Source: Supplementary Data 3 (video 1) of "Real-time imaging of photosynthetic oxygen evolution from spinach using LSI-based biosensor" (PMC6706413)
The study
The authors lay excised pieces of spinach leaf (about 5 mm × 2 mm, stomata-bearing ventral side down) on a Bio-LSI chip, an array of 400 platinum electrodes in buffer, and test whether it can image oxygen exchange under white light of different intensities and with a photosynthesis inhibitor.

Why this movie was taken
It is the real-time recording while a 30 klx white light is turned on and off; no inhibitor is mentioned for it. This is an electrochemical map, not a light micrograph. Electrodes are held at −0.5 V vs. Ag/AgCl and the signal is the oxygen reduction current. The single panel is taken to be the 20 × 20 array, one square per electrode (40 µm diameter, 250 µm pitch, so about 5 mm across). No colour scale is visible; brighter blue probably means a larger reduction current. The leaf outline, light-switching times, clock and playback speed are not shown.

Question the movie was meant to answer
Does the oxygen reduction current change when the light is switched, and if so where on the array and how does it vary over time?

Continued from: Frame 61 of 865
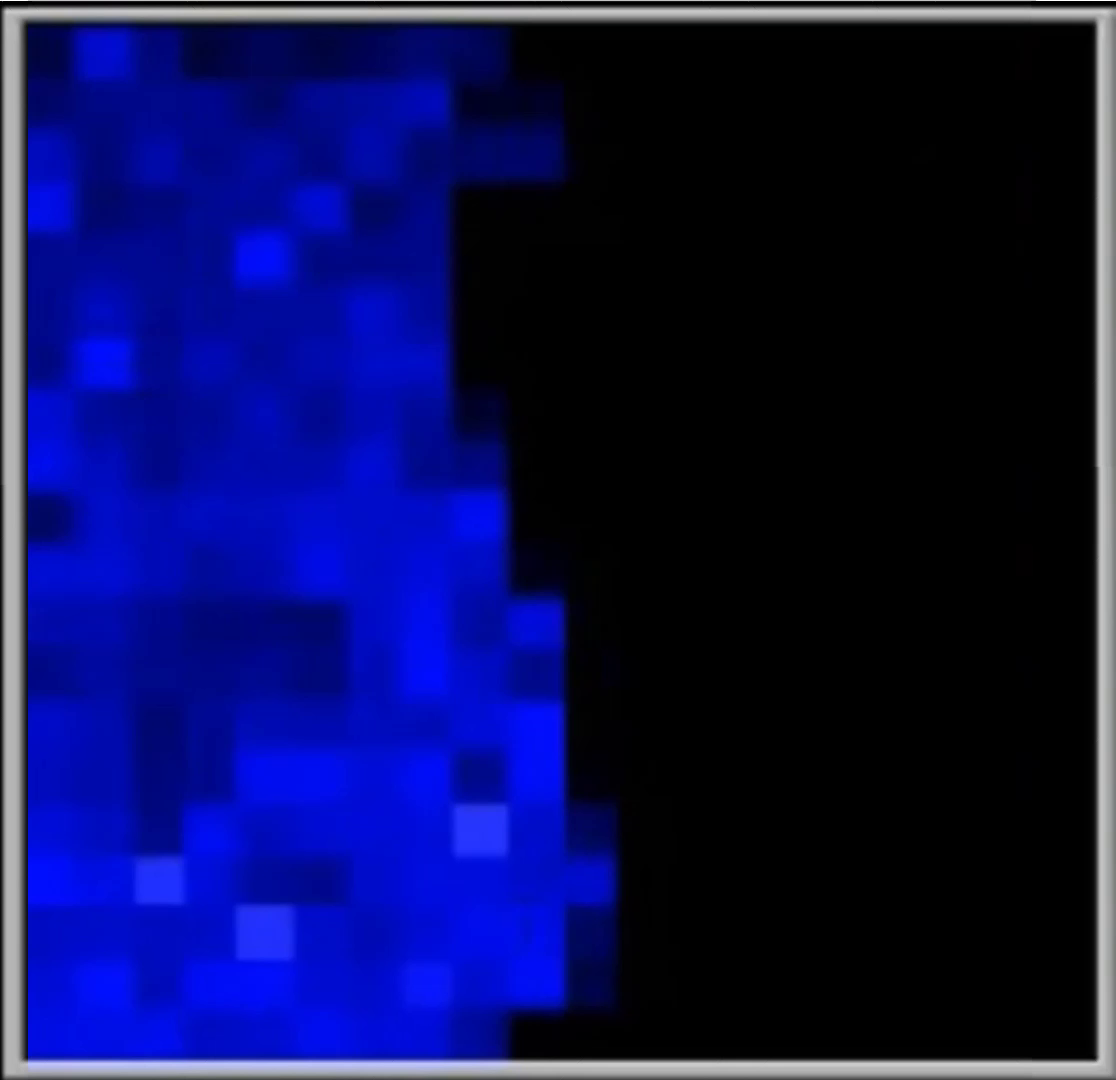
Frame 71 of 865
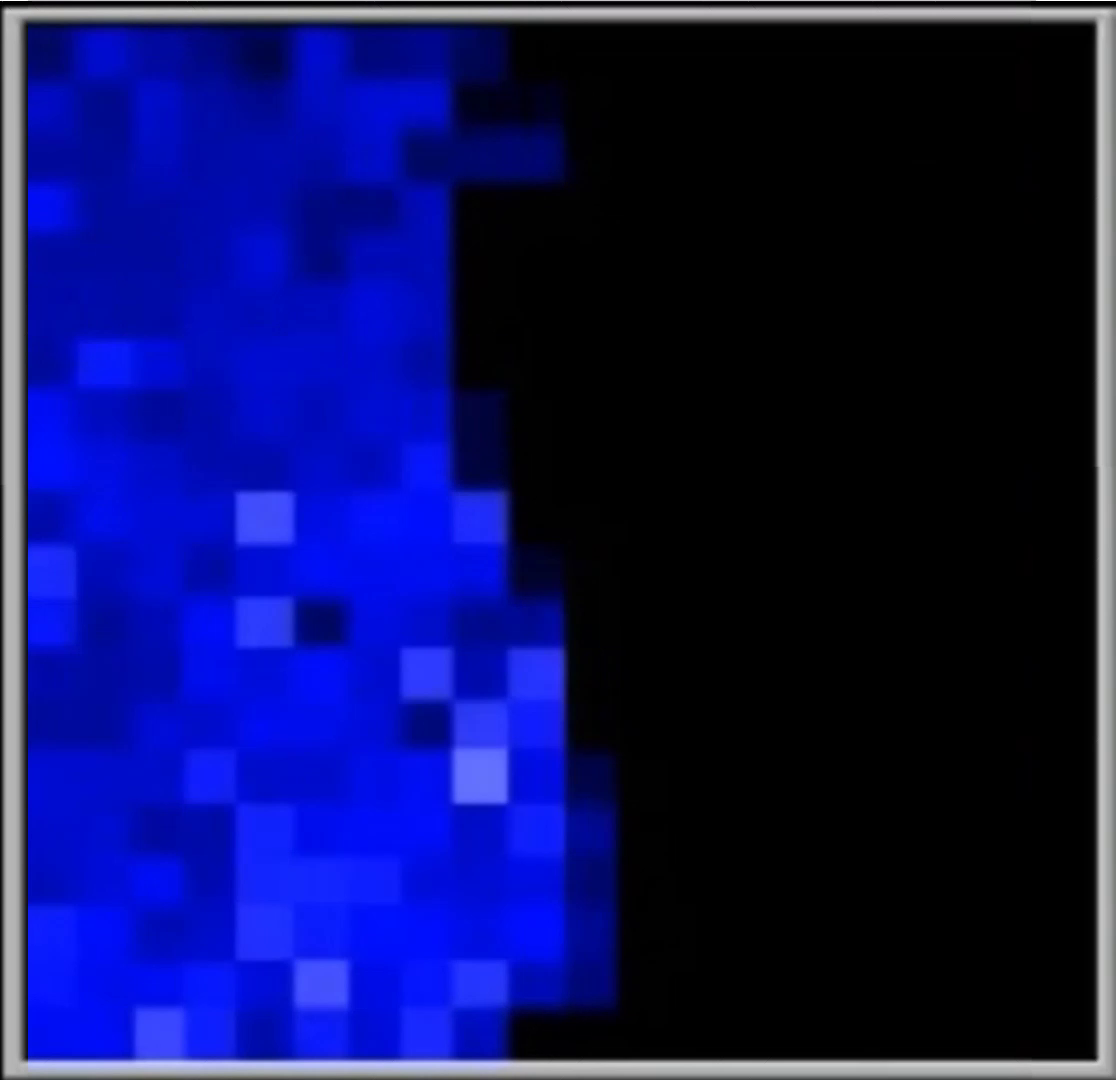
Mesophyll along the whole piece is still supplying oxygen faster than it is lost, with no plateau yet. Reduction current has risen modestly in both halves, and the early-responding half remains stronger. Its weak interior area gained slightly more than its surroundings and has drawn level with the neighbouring tissue toward the far end, but it still reads below the tissue near the cut end and the bare-array border. The gap is closing rather than closed, as expected if that area was late through slower photosynthetic induction, a larger oxygen deficit to refill, or oxygen spreading in from neighbouring tissue.

The highest readings gathered for a time near the cut end, then scattered through this half, while isolated electrodes dropped low beside bright ones. Dissolved oxygen should not jump so sharply between neighbours, so electrode or readout noise is more likely than stomata opening and closing.

The border with the bare array is essentially unchanged, so the added oxygen is still detected mainly beneath the leaf.

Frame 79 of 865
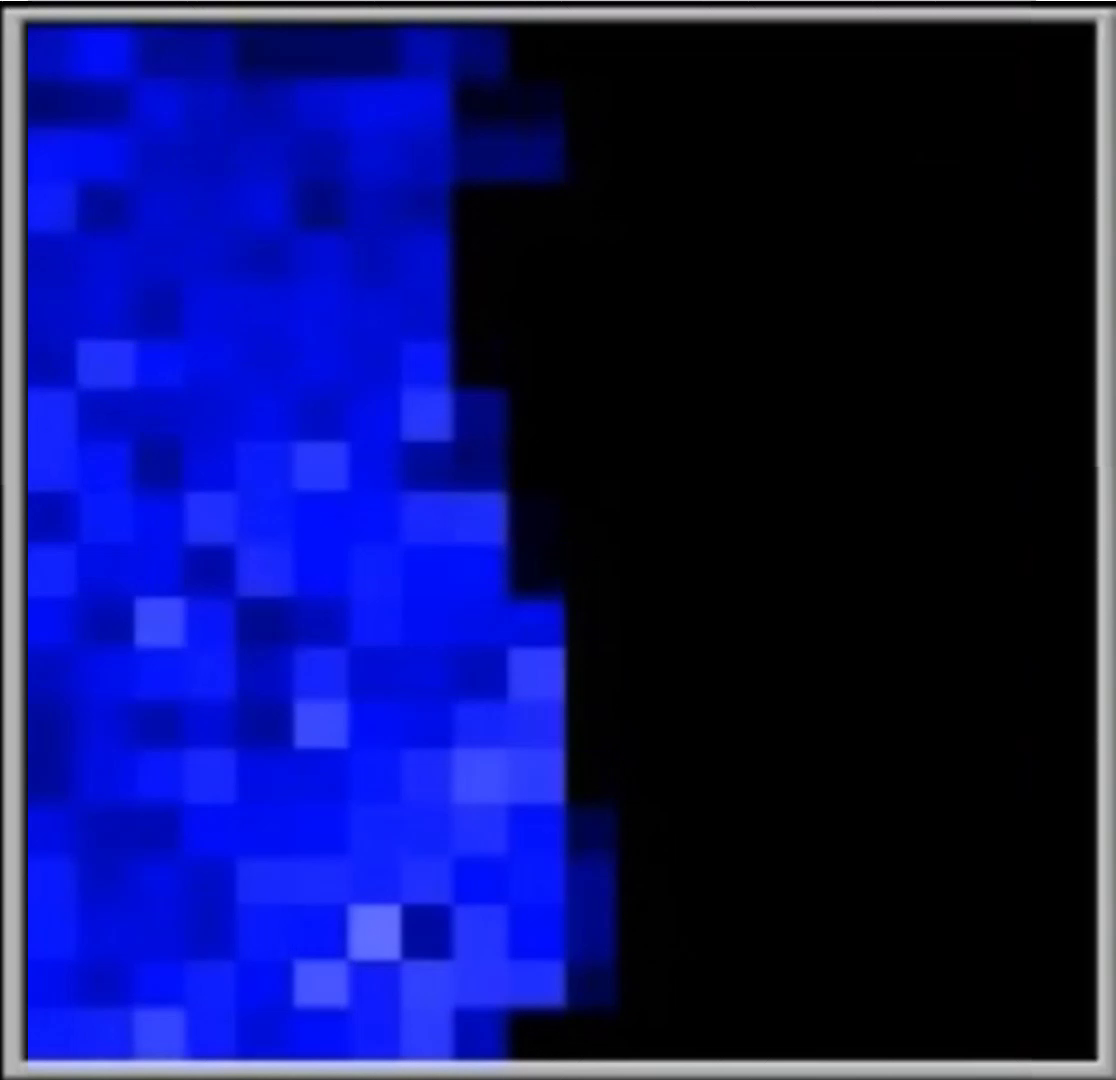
The leaf piece is still a net oxygen source, and the buffer beneath it continues to gain oxygen with no clear plateau. Current has risen slightly along the whole length, including the weaker far half, so the end-to-end gradient persists on a higher background. The weak interior area is brighter than before but still reads below the tissue on every side, and low readings keep recurring there and toward the side opposite the bare array. A delayed start is still enough to explain it; slower release or a wider gap under the leaf remains possible.

Tissue along the bare-array border in the stronger half again reads high, yet current still falls to near zero within one or two electrodes beyond it. So steep a drop suggests the leaf lies very close to the chip: oxygen is held in a thin layer beneath it, then probably spreads upward into open buffer at the edge. A display threshold could sharpen this boundary.

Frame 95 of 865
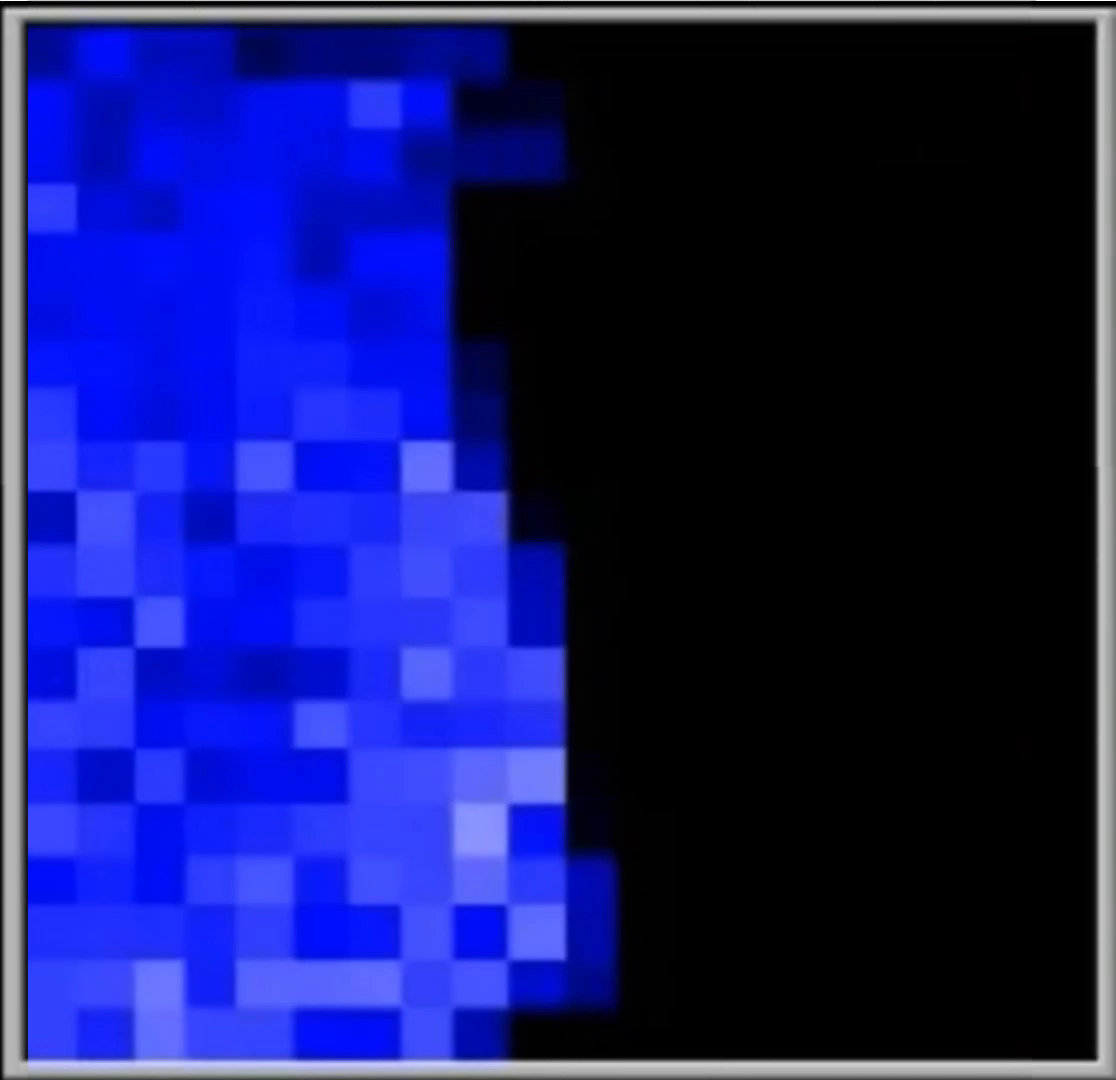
The leaf piece continues to put oxygen into the thin buffer layer faster than respiration, diffusion and the electrodes remove it. The rise is still shared: the far half now reads about as high as much of the stronger half did in the last note, while the stronger half has moved higher, most consistently near the bare-array border and the cut end. Such parallel gains fit photosynthesis along the whole piece, with oxygen accumulating and perhaps photosynthetic induction continuing. Low readings persist in the weak interior area, but on a higher background, so that tissue is probably contributing less rather than inactive.

The halves often meet at an abrupt, nearly straight step along an electrode row, whereas diffusing oxygen should blur such a step. I earlier attributed the end-to-end gradient to tissue release or leaf contact; differences in electrode or readout sensitivity may contribute too. The bare-array border gains only a few weak electrodes, so oxygen remains detectable mainly under the leaf.

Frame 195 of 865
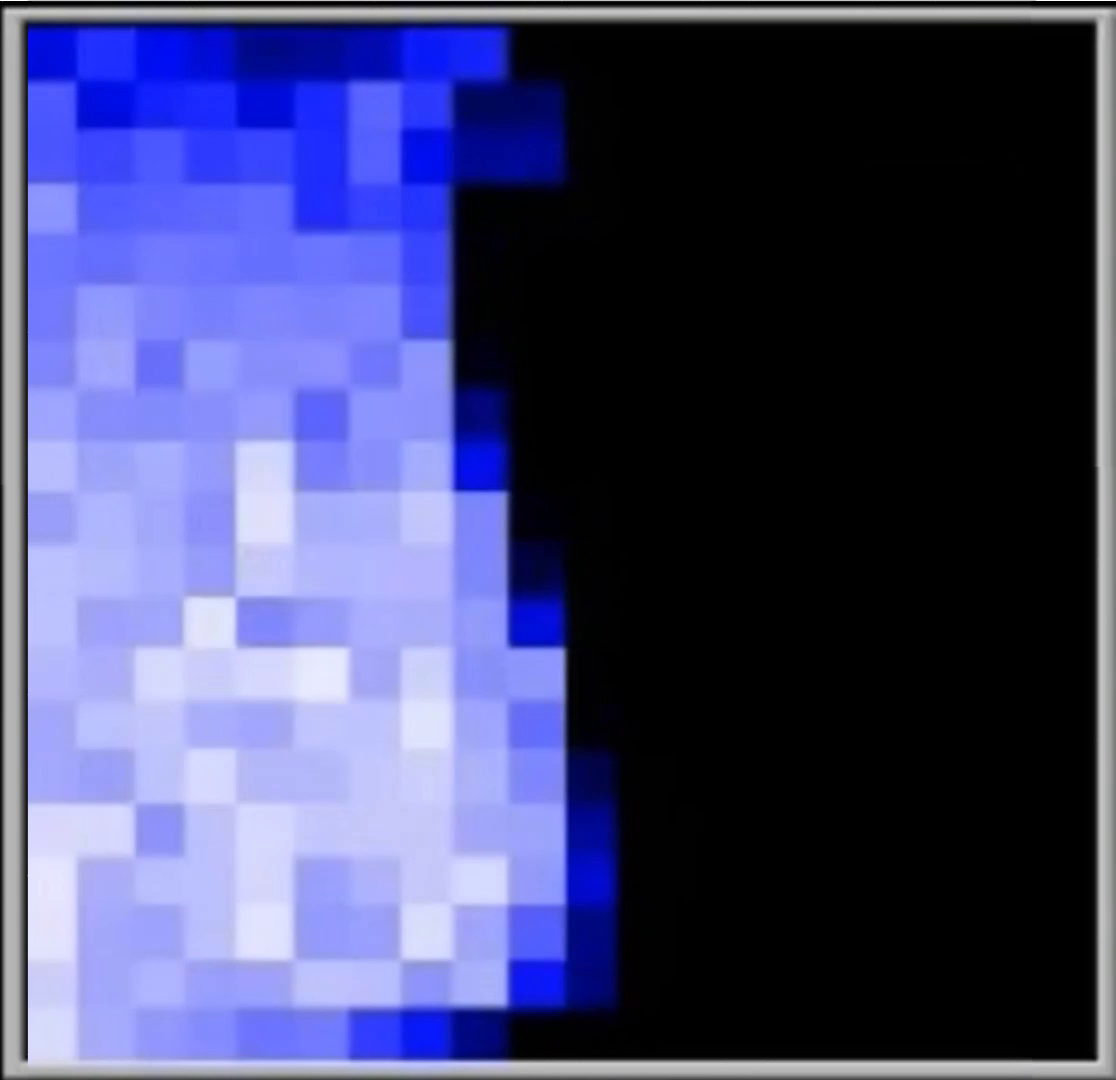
The leaf piece has enriched the buffer beneath it strongly, and its oxygen release is now nearly matched by loss. Reduction current climbed along nearly the whole piece, then bent over, and has changed little since about frame 165. At first the bare-array border led; the weak interior area then filled in to the level of its neighbours, and the highest readings spread across the interior and toward the side opposite the bare array. My earlier emphasis on easier release at the cut margin therefore fits only the start; oxygen trapped under the tissue and lost at the open edge better explains the present pattern.

A rise that slows smoothly is expected when release is steady but loss grows with the oxygen already held, and slow photosynthetic induction could stretch it further. The outermost far end and the bare-array border levelled first, probably because oxygen escapes more easily there, although weaker photosynthesis or poorer contact at the far end remains possible. The interior may still be creeping upward. The step between halves has softened into a gradient, making electrode sensitivity a less likely main cause. The bare array stays near zero, so sideways-escaping oxygen is still being diluted below detection.

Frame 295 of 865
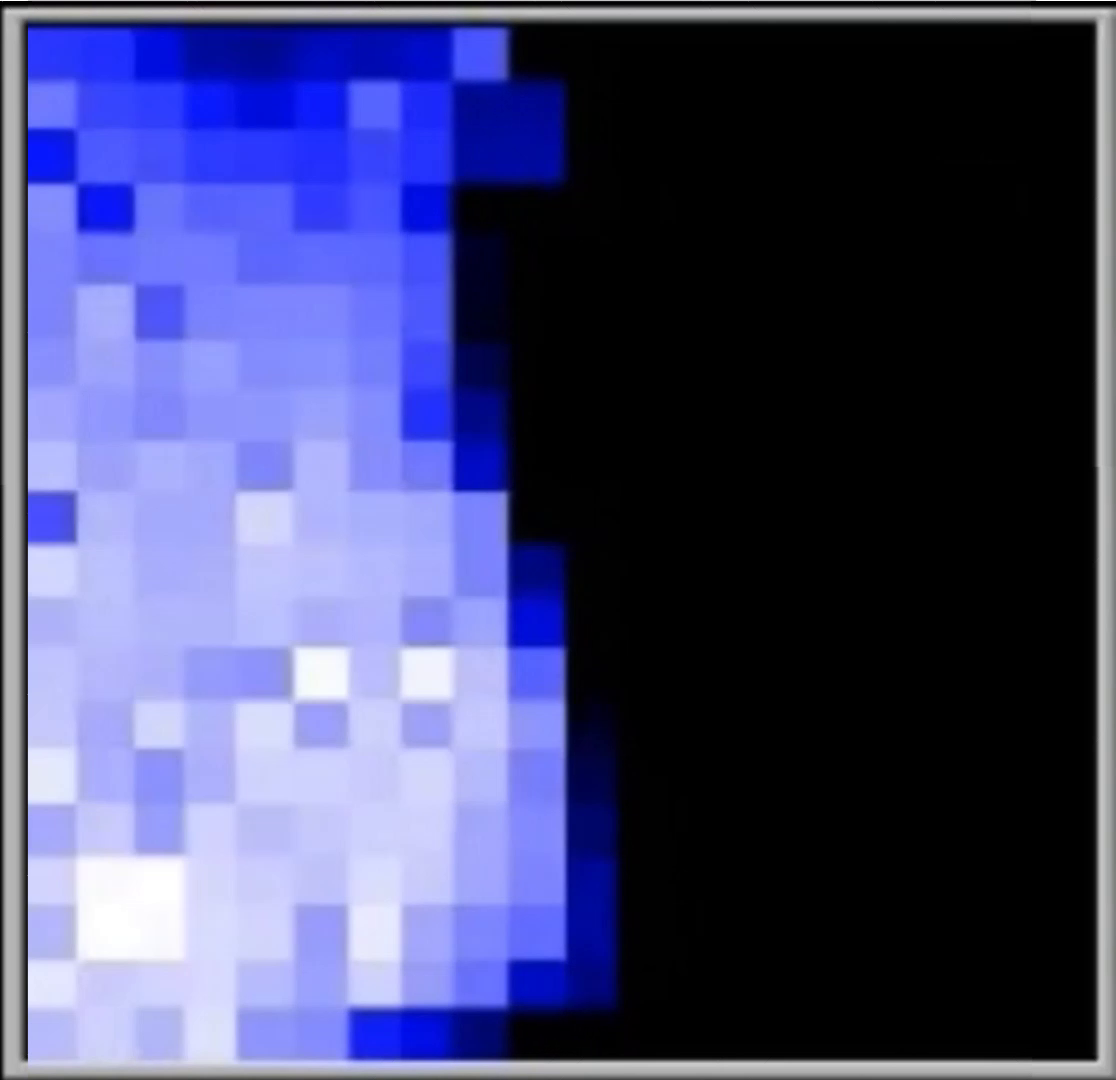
Oxygen release from the leaf piece is close to balance with diffusion, respiration and consumption at the electrodes. Reduction current has gained only slightly in the interior of the stronger half and at the early-responding corner, and shows no clear trend at the far end. Because the current is held high rather than falling, photosynthesis is probably still running under light. A plateau means that losses now match release, not that water splitting has stopped.

Tissue along the bare-array border shows no clear change either, so the profile across the leaf is essentially fixed: high and nearly flat across the interior, dropping toward the bare array. That fits oxygen retained beneath the tissue and lost at its open edge. Current does not drop in the same way at the side opposite the bare array, which coincides with the edge of the electrode array; the leaf may extend past it, or oxygen may be held there.

Very high readings at single electrodes, and a cluster of four near the early-responding end, appear too briefly to count as lasting local release. Electrode or readout noise is the likelier cause.

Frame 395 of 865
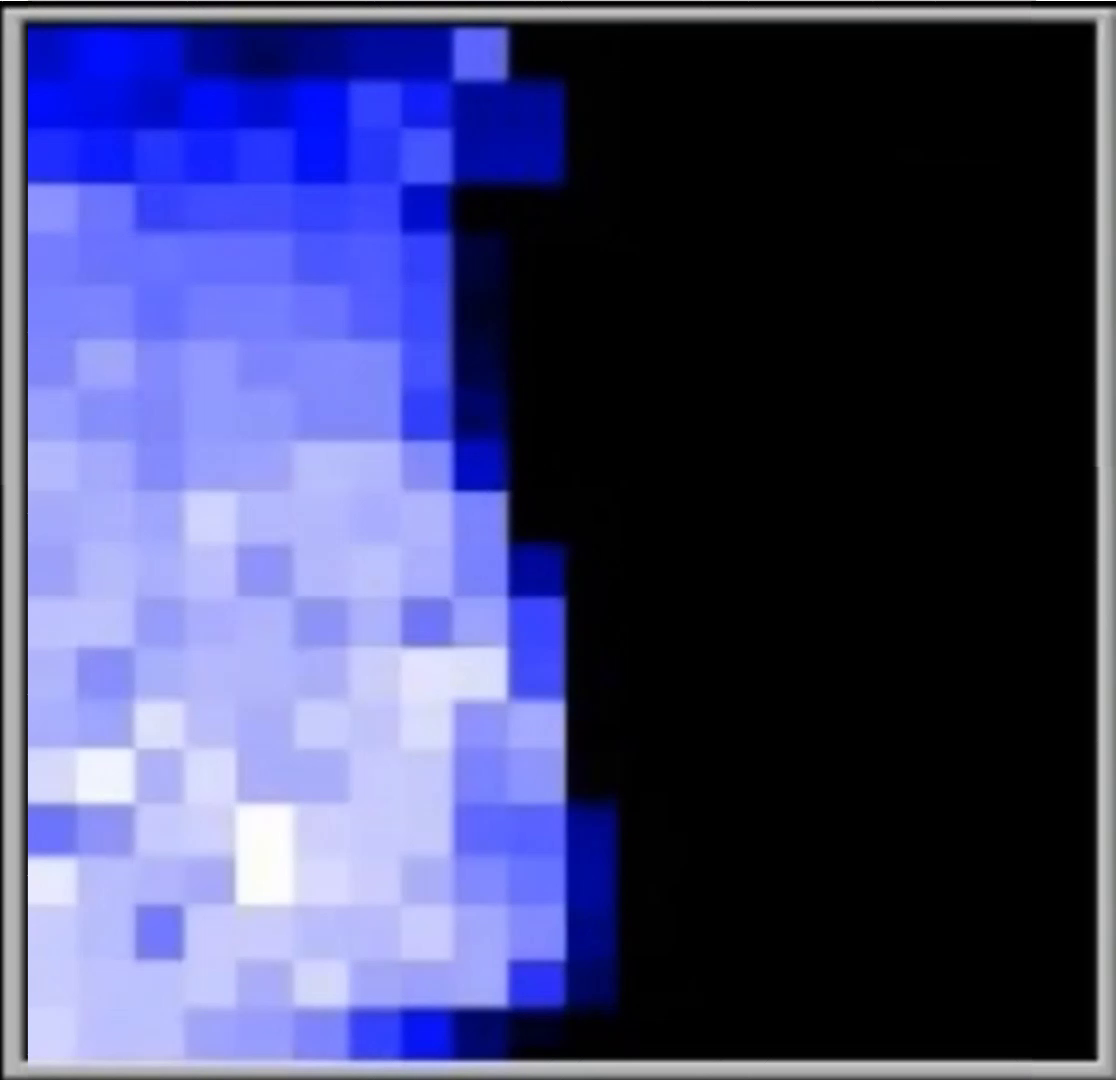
The leaf piece is holding an approximate steady state: oxygen from water splitting is replaced about as fast as diffusion, respiration and the electrodes remove it. Reduction current in the stronger half flickers from electrode to electrode, but its overall level shows no clear trend. Had the light gone off, release should have stopped along the whole piece and the trapped oxygen drained away, so photosynthesis is probably still running.

The far end is the exception. Its outer three or four electrode rows have weakened gradually, though unevenly, making the end-to-end gradient steeper. My last note's balance therefore fits the interior better than this end, where losses now slightly exceed release. Slight lifting of the leaf, letting oxygen escape, would explain this, as would declining photosynthesis in cut tissue or electrode drift; the map cannot separate them. The bare-array border has lost only an electrode or two of weak current, so there is still no sign of oxygen spreading outward.

